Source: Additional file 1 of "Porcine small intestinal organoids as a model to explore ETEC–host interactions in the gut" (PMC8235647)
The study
The authors grow enteroids (small 3D cultures of gut epithelium) in Matrigel from crypts of the small intestine of 6- to 10-week-old piglets, and test how they respond to toxins of enterotoxigenic E. coli (ETEC), a cause of diarrhoea in piglets.

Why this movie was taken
It is the positive-control condition of a live-imaging assay. A spheroid derived from ileum, 6 days after passaging, was given guanylin (10 µM), a natural gut peptide whose function the ETEC toxin STa mimics. The spheroid is an epithelial layer enclosing a pseudo-lumen. The images are greyscale, apparently transmitted light, with no fluorescent marker described. Single panel, one spheroid in the centre. Imaged at 37 °C every 10 min for about 2 h; the clock is printed at top right, with 0 min as the initial state. In this assay the authors outline each spheroid and measure its area over time. Scale bar 100 µm.

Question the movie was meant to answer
Does the spheroid change in size or shape after guanylin is added, and if so, how and when?

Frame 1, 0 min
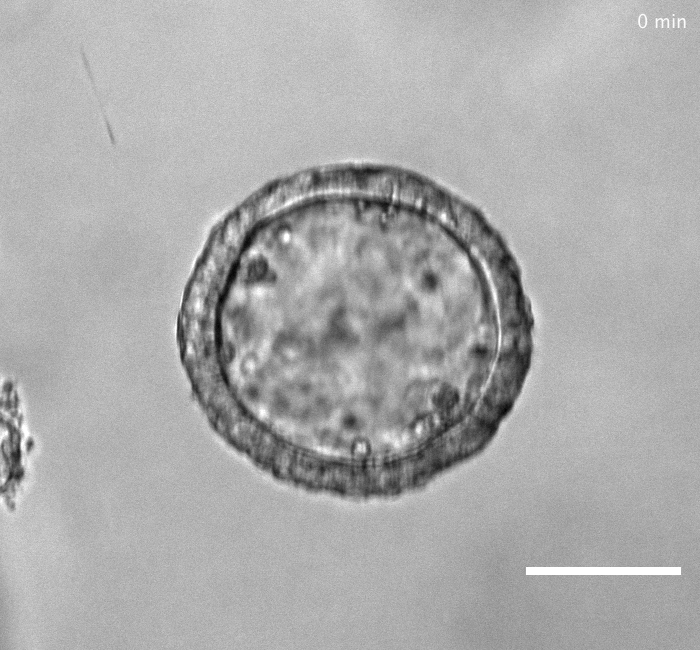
A single layer of ileal epithelial cells has sealed itself into a hollow ball, with its basal side against the Matrigel and its apical side, as usual for enteroids grown this way, facing the closed pseudo-lumen. Tight junctions normally let such an epithelium hold fluid, so lumen volume reflects the balance of secretion and absorption. In intestinal epithelium, guanylin binds guanylate cyclase C, mainly on the apical membrane, and raises cGMP. Through cGMP-dependent kinase this opens CFTR, so chloride and bicarbonate leave the cell, while NHE3-mediated sodium uptake is restrained; water follows the ions. STa hijacks the same receptor. The experiment asks whether this drive inflates the spheroid. Since the receptor is mostly luminal, peptide in the medium would have to cross the epithelium or reach a basolateral pool; the frame cannot say which.

At 0 min the epithelium is intact and already moderately distended: it is about 230 by 215 µm across, around a lumen of roughly 175 µm. Its wall is still 20–25 µm thick, with faint radial striations suggesting columnar cells not yet stretched flat, so it has room to thin. The smooth apical border shows no buds, and the rounded bodies inside are probably shed, dying cells and mucus.

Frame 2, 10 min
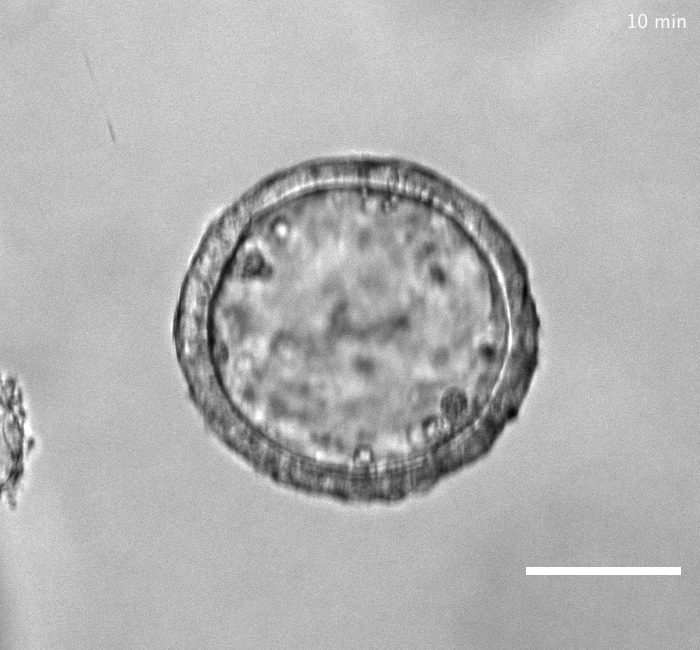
The epithelium is already pumping fluid into its closed lumen, and the cells are being stretched to make room for it. The whole spheroid has grown to about 236 by 223 µm, roughly 7% more outlined area, but the lumen has widened more, by about 14% in section, which would be near 20% in volume if it is roughly spherical. The wall has thinned by a few micrometres, most clearly at its two sides. Estimated the same way, total epithelial volume is almost unchanged, so the cells are becoming shorter and broader rather than swelling or multiplying; ten minutes is also too short for growth.

This timing fits the cGMP–CFTR route, which needs no new protein synthesis, and suggests guanylin reaches its receptor quickly. Basal secretion or an osmotic shift when the peptide was added could contribute, and this spheroid alone cannot exclude them. The wall stays continuous, so the fluid is being retained.

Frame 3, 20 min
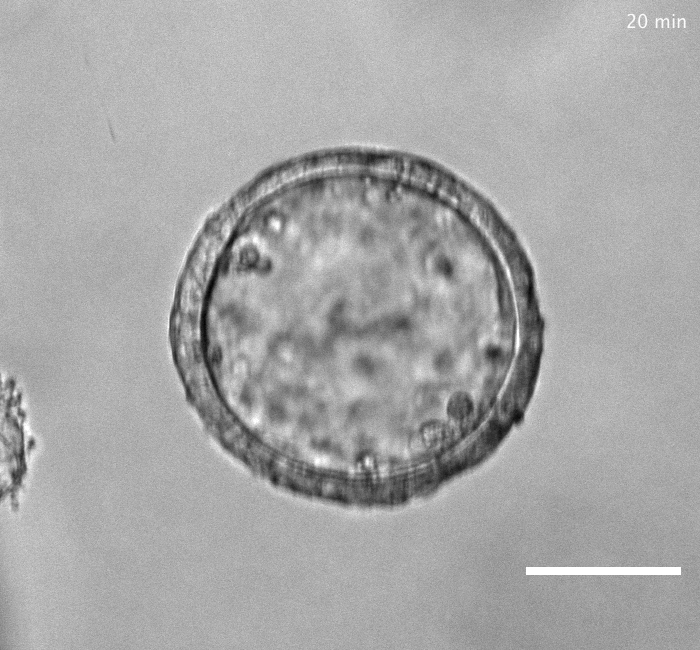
The epithelium keeps secreting into its sealed lumen at about the same pace as before. The spheroid is now about 242 by 232 µm, another 6% in outlined area and 13% above the start, while the lumen has gained about 11% in section, or roughly 17% in volume. That is about 0.6 nL in ten minutes, or a fluid layer some 5 µm deep over the apical surface. The wall has thinned by another 2 µm or so where its edges are clear, and its estimated tissue volume is again nearly unchanged, so the cells are still flattening and spreading to fit the lumen.

The steady rate fits continuing CFTR-driven chloride secretion, and makes a brief osmotic shift at addition less likely; basal secretion remains possible. The spheroid enlarges on all sides, and shed bodies near the wall move outward with it, as expected from internal pressure. The epithelium stays continuous, without visible collapse or rupture, so its junctions are still holding the fluid.

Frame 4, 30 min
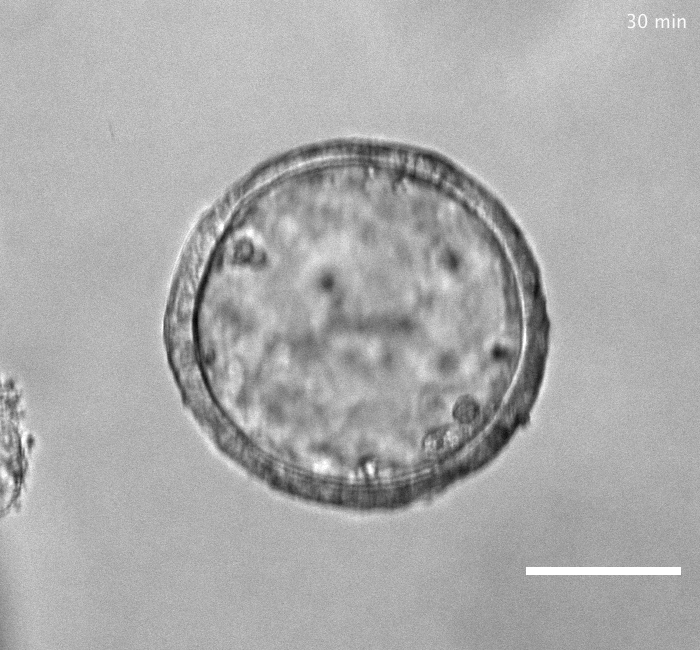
The epithelium is still secreting, with no sign of slowing. The spheroid is now about 250 by 241 µm, another 6–7% in outlined area and roughly 20% above the start. The lumen gains about 10% in section, or some 15% in volume. That percentage is falling because the lumen is larger; the fluid added is about 0.6–0.7 nL, no less than before. A fixed population of cells pumping at an undiminished rate would behave this way, suggesting that CFTR-driven chloride secretion is sustained and that back-pressure is not yet limiting it.

The side walls thin by another 1–2 µm, as a similar tissue volume is spread over a larger surface. The outline bulges slightly unevenly, fuller at the left and flatter at the upper left, perhaps where cells or surrounding Matrigel yield differently.

Most shed bodies near the wall still move outward with it. A small one beside the cluster at the upper left has gone, however, and a blurred dark body has appeared nearer mid-lumen on that same side. It may be the same debris, loosened from the wall and now out of focus, though a ten-minute gap prevents tracking. The continuous wall and growing lumen show that the fluid is being retained.

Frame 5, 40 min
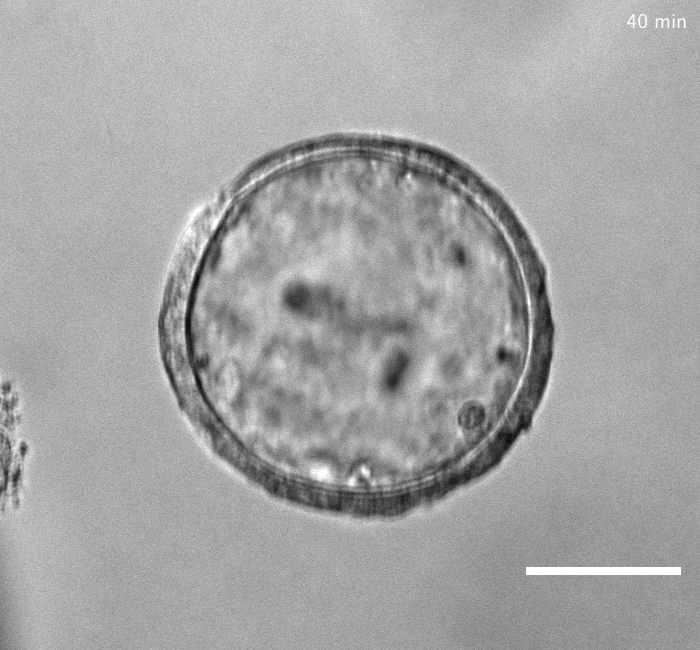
The epithelium keeps filling its lumen at an undiminished pace 40 minutes after guanylin. The spheroid is now about 255 by 248 µm, another 5% or so in outlined area and roughly 27% above the start. The lumen again gains about 9–10% in section, with some 0.6 nL of fluid added, so CFTR-driven secretion is probably sustained and back-pressure is still not limiting. The cells pay for this by flattening: the side walls lose another micrometre or so, to roughly 14–17 µm, yet stay continuous.

The flatter stretch at the upper left now ends in a shallow shoulder of the basal outline, perhaps because cells or Matrigel yield unevenly there.

Two shed clusters, one at the upper left and one at the lower right, have left their places beside the wall, and larger, blurred bodies now lie nearer mid-lumen, one on each of those sides. They are probably the same material, loosened from the apical surface and drifting or sinking out of focus, but ten-minute gaps prevent tracking. Bodies that still sit by the wall keep following it outward, so debris movement is only a weak gauge of pressure.

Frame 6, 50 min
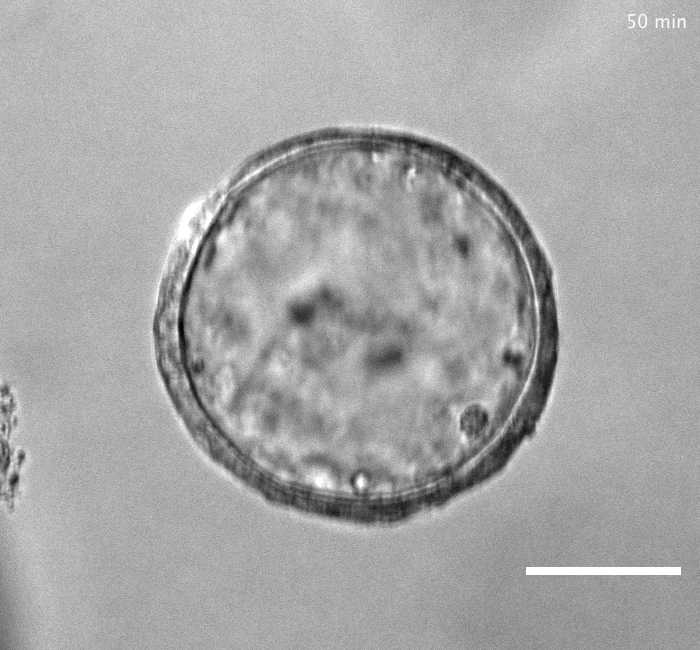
The epithelium is still pumping fluid into its lumen, and its output 50 minutes after guanylin has not fallen. The spheroid is now about 261 by 256 µm, another 6% in outlined area and roughly 35% above the start, while the lumen gains about 9% in section. If it is spherical and its tissue volume is fixed, some 0.7 nL was added, as much as in any earlier interval or slightly more. Spread over the enlarged apical surface, that is a layer about 4.5 µm deep, against some 5 µm at 20 minutes. Secretion per area is therefore at most slightly lower, and secretion per cell has held or risen, as expected if the same cells, with at least the same number of active transporters, are simply stretched wider. This fits sustained CFTR-driven secretion but does not prove it.

The side walls thin by 1–2 µm and remain continuous. The shallow shoulder at the upper left is still there, so the uneven yielding has lasted at least ten minutes. The two blurred mid-lumen bodies have moved closer together and toward the middle, and the elongated one has turned, which supports loose material in fluid, whereas the rounded body near the lower-right wall still follows it outward.

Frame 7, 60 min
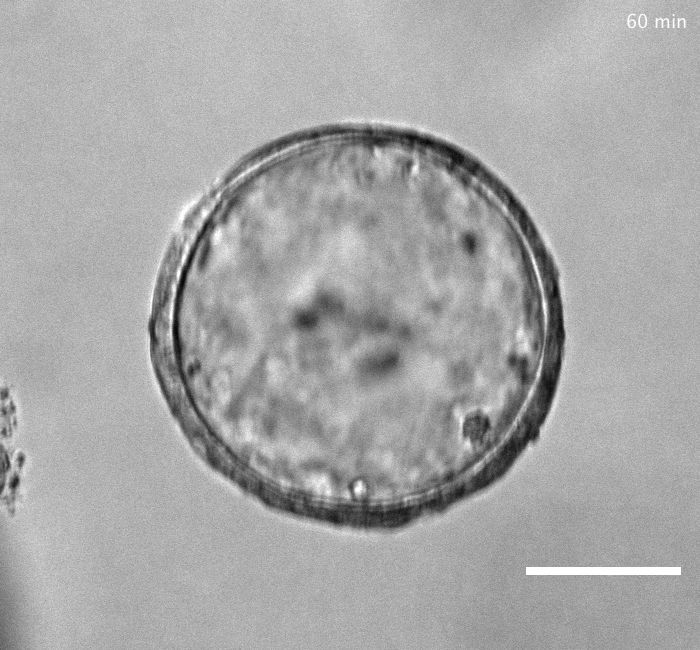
The epithelium is still driving fluid into its lumen an hour after guanylin, with no sign of a plateau. The spheroid is now about 268 by 262 µm, another 5–6% in outlined area and roughly 42% above the start. The lumen gains about 8% in section, or some 0.7–0.8 nL, at least as much as in the earlier steps. Undiminished output over an hour fits sustained guanylate cyclase C–cGMP–CFTR signalling without obvious desensitisation, although basal secretion is still not excluded.

The cells must keep spreading: the side walls are now about 11–15 µm, roughly half to two thirds of their starting height, though the change in this one interval is near what I can resolve. The new fluid equals a layer of about 4 µm over the apical surface.

The upper-left shoulder is shrinking. The two blurred mid-lumen bodies shift by another 4–5 µm and end up about 59 µm apart, against 64 µm ten minutes ago. Slowing drift toward the middle would suit shed material settling on the out-of-focus floor of the lumen, but thick mucus could slow it in the same way.

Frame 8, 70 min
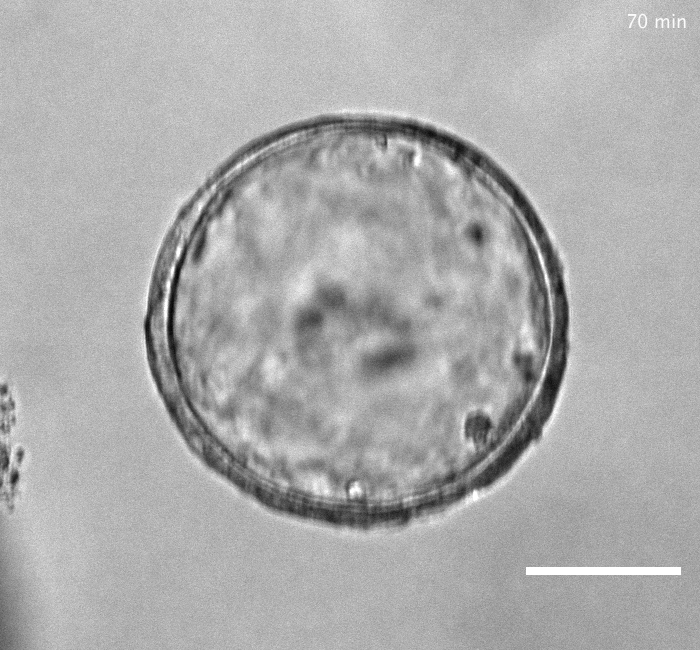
The epithelium is still secreting into its sealed lumen 70 minutes after guanylin. The spheroid is now about 273 by 268 µm, roughly 4–5% more outlined area than ten minutes ago and some 48% above the start. That is the smallest percentage step so far, but the fluid added is still around 0.6–0.7 nL, within the scatter of earlier intervals. A fixed cell population pumping steadily into an ever larger sphere would show this shrinking percentage, so I would not yet call it desensitisation or back-pressure. Sustained cGMP-driven CFTR secretion remains the likely cause.

The continuous wall holds the fluid, with any thinning in this interval near my resolution. The shoulder at the upper left has smoothed out, perhaps because internal pressure is rounding out locally resistant cells or Matrigel.

A dark body at the upper right moves outward, by about 5 µm against some 3 µm for the wall. It may lie on a part of the epithelium, out of the focal plane, that stretches more than the rim, or it may slide along the surface. The mid-lumen bodies now shift only slightly and keep their distance from each other, as material that has come to rest on an out-of-focus floor, or is held in mucus, would do.

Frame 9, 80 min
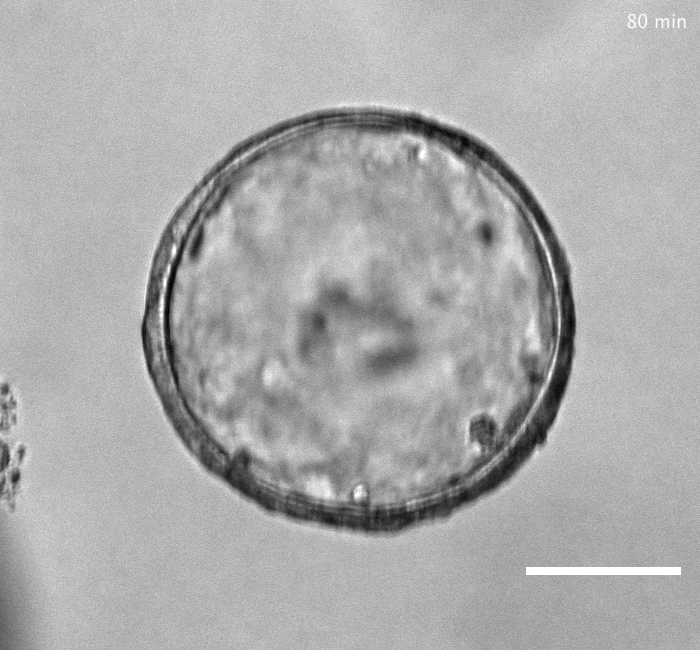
The epithelium keeps secreting 80 minutes after guanylin, still without a plateau. The spheroid is now about 280 by 275 µm, roughly 5% more outlined area than ten minutes ago and some 56% above the start. It has gained another 0.8 nL or so, so the smaller step at 70 minutes was probably measurement scatter rather than early desensitisation or back-pressure. This fits sustained cGMP-driven CFTR secretion, with basal secretion still possible. Any further thinning of the side walls in this interval is small.

A dark body now bulges into the lumen from the lower-left wall, where only a pale, blurred projection was visible before, and the epithelium under it has darkened through its full height, from the apical bulge to the basal side. A small apical body at the top is no longer visible. The bulge could be a cell being squeezed out of the layer, as gut epithelia routinely do while their junctions reseal the gap (PMC9027054), but debris moving into focus over a darker stretch of wall would look similar. The wall stays continuous and the lumen still expands, so if a cell is leaving, its neighbours are keeping the barrier sealed.

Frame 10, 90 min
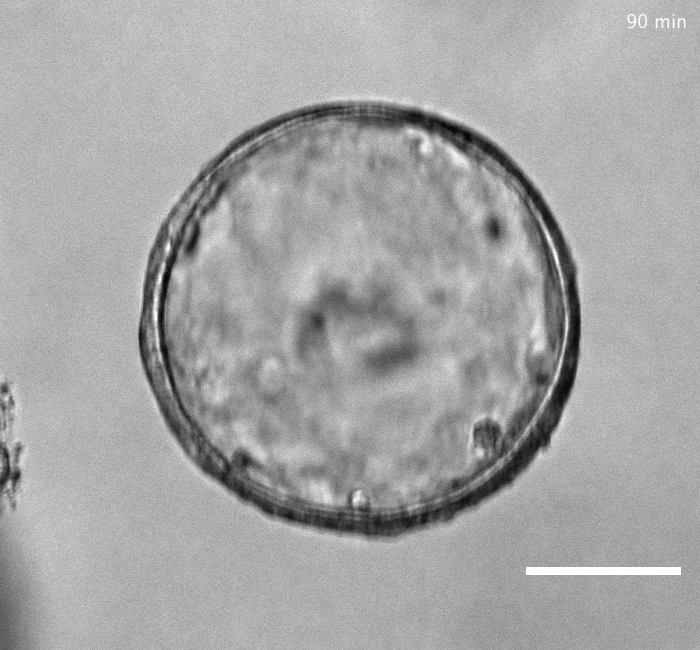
The epithelium is still pushing fluid into its lumen at 90 minutes, as strongly as before. The spheroid is now about 285 by 281 µm, roughly 5% more outlined area than ten minutes ago and some 63% above the start. The fluid added is about 0.8 nL, no less than in the previous interval and more than the 0.6 nL or so of the first steps. Sustained cGMP–CFTR secretion therefore remains likely, and neither desensitisation nor back-pressure shows.

The wall stays continuous, with its sides now only about 8–12 µm high. The dark body at the lower left has become a compact, rounded shape on the apical side, with a short tail and a lighter gap between it and the wall, while the wall below it is again of even height. It moves outward only slightly as the wall expands. This would suit an extruding cell clearing the layer, or debris coming to rest there.

The two bodies near the right wall again move outward with it, while the mid-lumen ones barely move, as expected of material lying on the out-of-focus floor or held in mucus.

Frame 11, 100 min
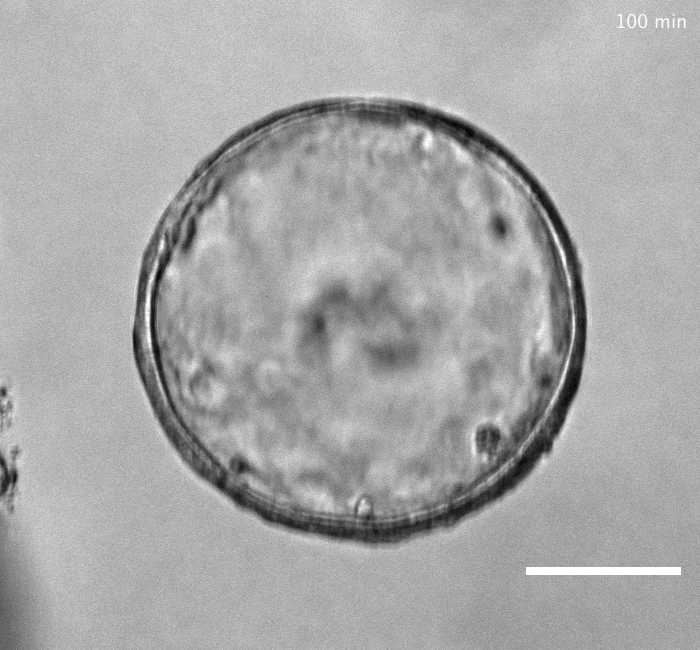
The epithelium is still secreting at 100 minutes, and if anything faster than in the first half hour. The spheroid is now about 293 by 288 µm, roughly 5% more outlined area than ten minutes ago and some 71% above the start. With tissue volume fixed and the shape near spherical, the fluid added is about 0.9 nL, against some 0.6 nL per ten minutes at first. Secretion by the whole epithelium may thus be creeping up, as would happen if cGMP or the number of CFTR channels in the apical membrane were still rising; if the unseen vertical axis grows less than the visible outline, the increase would be overestimated. Lumen volume has more than tripled, with basal secretion still a possible contributor.

The cells again stretch without a visible break, and any further thinning in this step is near my resolution.

The dark body at the lower left now moves outward with the wall, so it probably still clings to the apical surface even though a lighter gap separates most of it from the layer. The rounded body at the lower right moves outward by about 2 µm while the wall moves by about 3 µm, so it lags only slightly.

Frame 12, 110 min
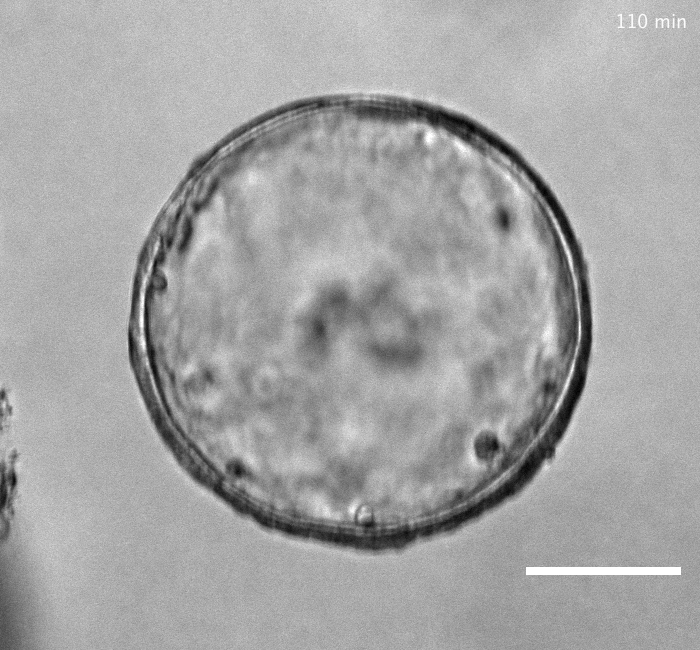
The epithelium is still secreting at 110 minutes, with no plateau or collapse. The spheroid is now about 299 by 295 µm, roughly 4–5% more outlined area than ten minutes ago and nearly 80% above the start. It gains another 0.8–0.9 nL, and the lumen probably holds nearly four times its initial volume. The outlined area has grown almost linearly, which in a sphere means that the volume added per interval has risen somewhat. This fits sustained, perhaps still increasing, guanylate cyclase C–cGMP–CFTR signalling, without obvious desensitisation or limiting back-pressure. Without an untreated spheroid, guanylin's share over basal secretion stays unmeasured.

The cells keep spreading as a continuous barrier, but not evenly: the side walls are down to about 7–10 µm, while the wall at the lower edge is still about 14 µm, so some cells have flattened more than others.

A small rounded body now sits against the apical surface at the upper left, where none was evident before. It could be a cell being extruded or debris coming into focus. Most wall-side bodies move outward with the epithelium; the lower-right one shifts about 5 µm, partly along the wall, consistent with loose contact. The mid-lumen bodies barely move.

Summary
A sealed ileal epithelium responds to guanylin as a fluid pump enclosing its own reservoir. In other work, activated guanylate cyclase C raises cGMP, which opens CFTR, draws more CFTR to the apical membrane and restrains sodium absorption (PMC3153297); water follows the retained salt. The movie shows only the mechanical outcome. Filling is visible by 10 min and continues to 110 min, taking the lumen from about 3 to 11 nL if it is spherical. With tissue volume fixed, the fluid added rises from roughly 0.6 nL per 10 min at first to 0.8–0.9 nL at the end. The cells make room by flattening. Their side walls fall from 21–24 µm to about 11–15 µm at 60 min and 7–10 µm at 110 min, while the lower wall stays thicker, at about 14 µm. Estimated tissue volume stays at roughly 2.3–2.8 nL, which argues against growth or cell swelling. A shallow shoulder of the basal outline comes and goes between 40 and 70 min. Some debris leaves the wall at 30–40 min, and probably the same material then gathers, out of focus, nearer the middle. No leak or collapse is visible.

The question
Yes, the spheroid changes. It grows from about 230 by 215 to 299 by 295 µm, nearly 80% more outlined area. Enlargement is visible by 10 min, reaches about 20% at 30 min, 42% at 60 min and 56% at 80 min, and is still continuing at 110 min, without lag, plateau or collapse at this sampling. Shape changes modestly, from slightly oval to nearly circular, with a thinner wall and no budding. Collapse would have been seen: in the study's other movie a duodenal spheroid given guanylin grows by about 45% in 50 min, is back to its starting area at 70 min, shrinks to 90% at 80 min and then refills. This movie clearly answers how and when size changes; the 0, 30, 60 and 110 min frames show it best. It only partly answers whether guanylin is the cause, because neither movie has an untreated spheroid or a CFTR or cGMP readout.

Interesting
1. The apical surface area rises about 2.4-fold in under two hours (confident, assuming a sphere), and the wall thins unevenly around the rim. Cells may unfold spare membrane, flatten microvilli or insert vesicles, and some may resist stretch more than others. Membrane and brush-border labels, electron microscopy and exocytosis inhibitors could separate these.

2. Total secretion does not fall as cell height roughly halves; it probably rises by about half, although output per apical area drops from some 5 to 4 µm of fluid per 10 min (moderately sure, since the height of the spheroid is unseen). A growing pool of active CFTR could explain this: the related agonist linaclotide moves CFTR to the cell surface within 30 min (PMC5471438). Peptide added outside apparently acts within 10 min. Guanylin dose series, CFTR inhibition, a cGMP sensor, and comparison of luminal microinjection with bath addition would test rate and access.

3. At 80 min a dark bulge joins a darkened, full-height stretch of the lower-left wall; by 90 min it is a rounded body on the apical side above a wall of even height. Another small body appears at the upper left at 110 min. The first may be a cell extruded from the stretched layer (moderate to low confidence), the second equally debris entering focus. Confocal imaging with nuclear, junction and caspase reporters, in guanylin-treated, untreated and mechanically inflated spheroids, would decide.

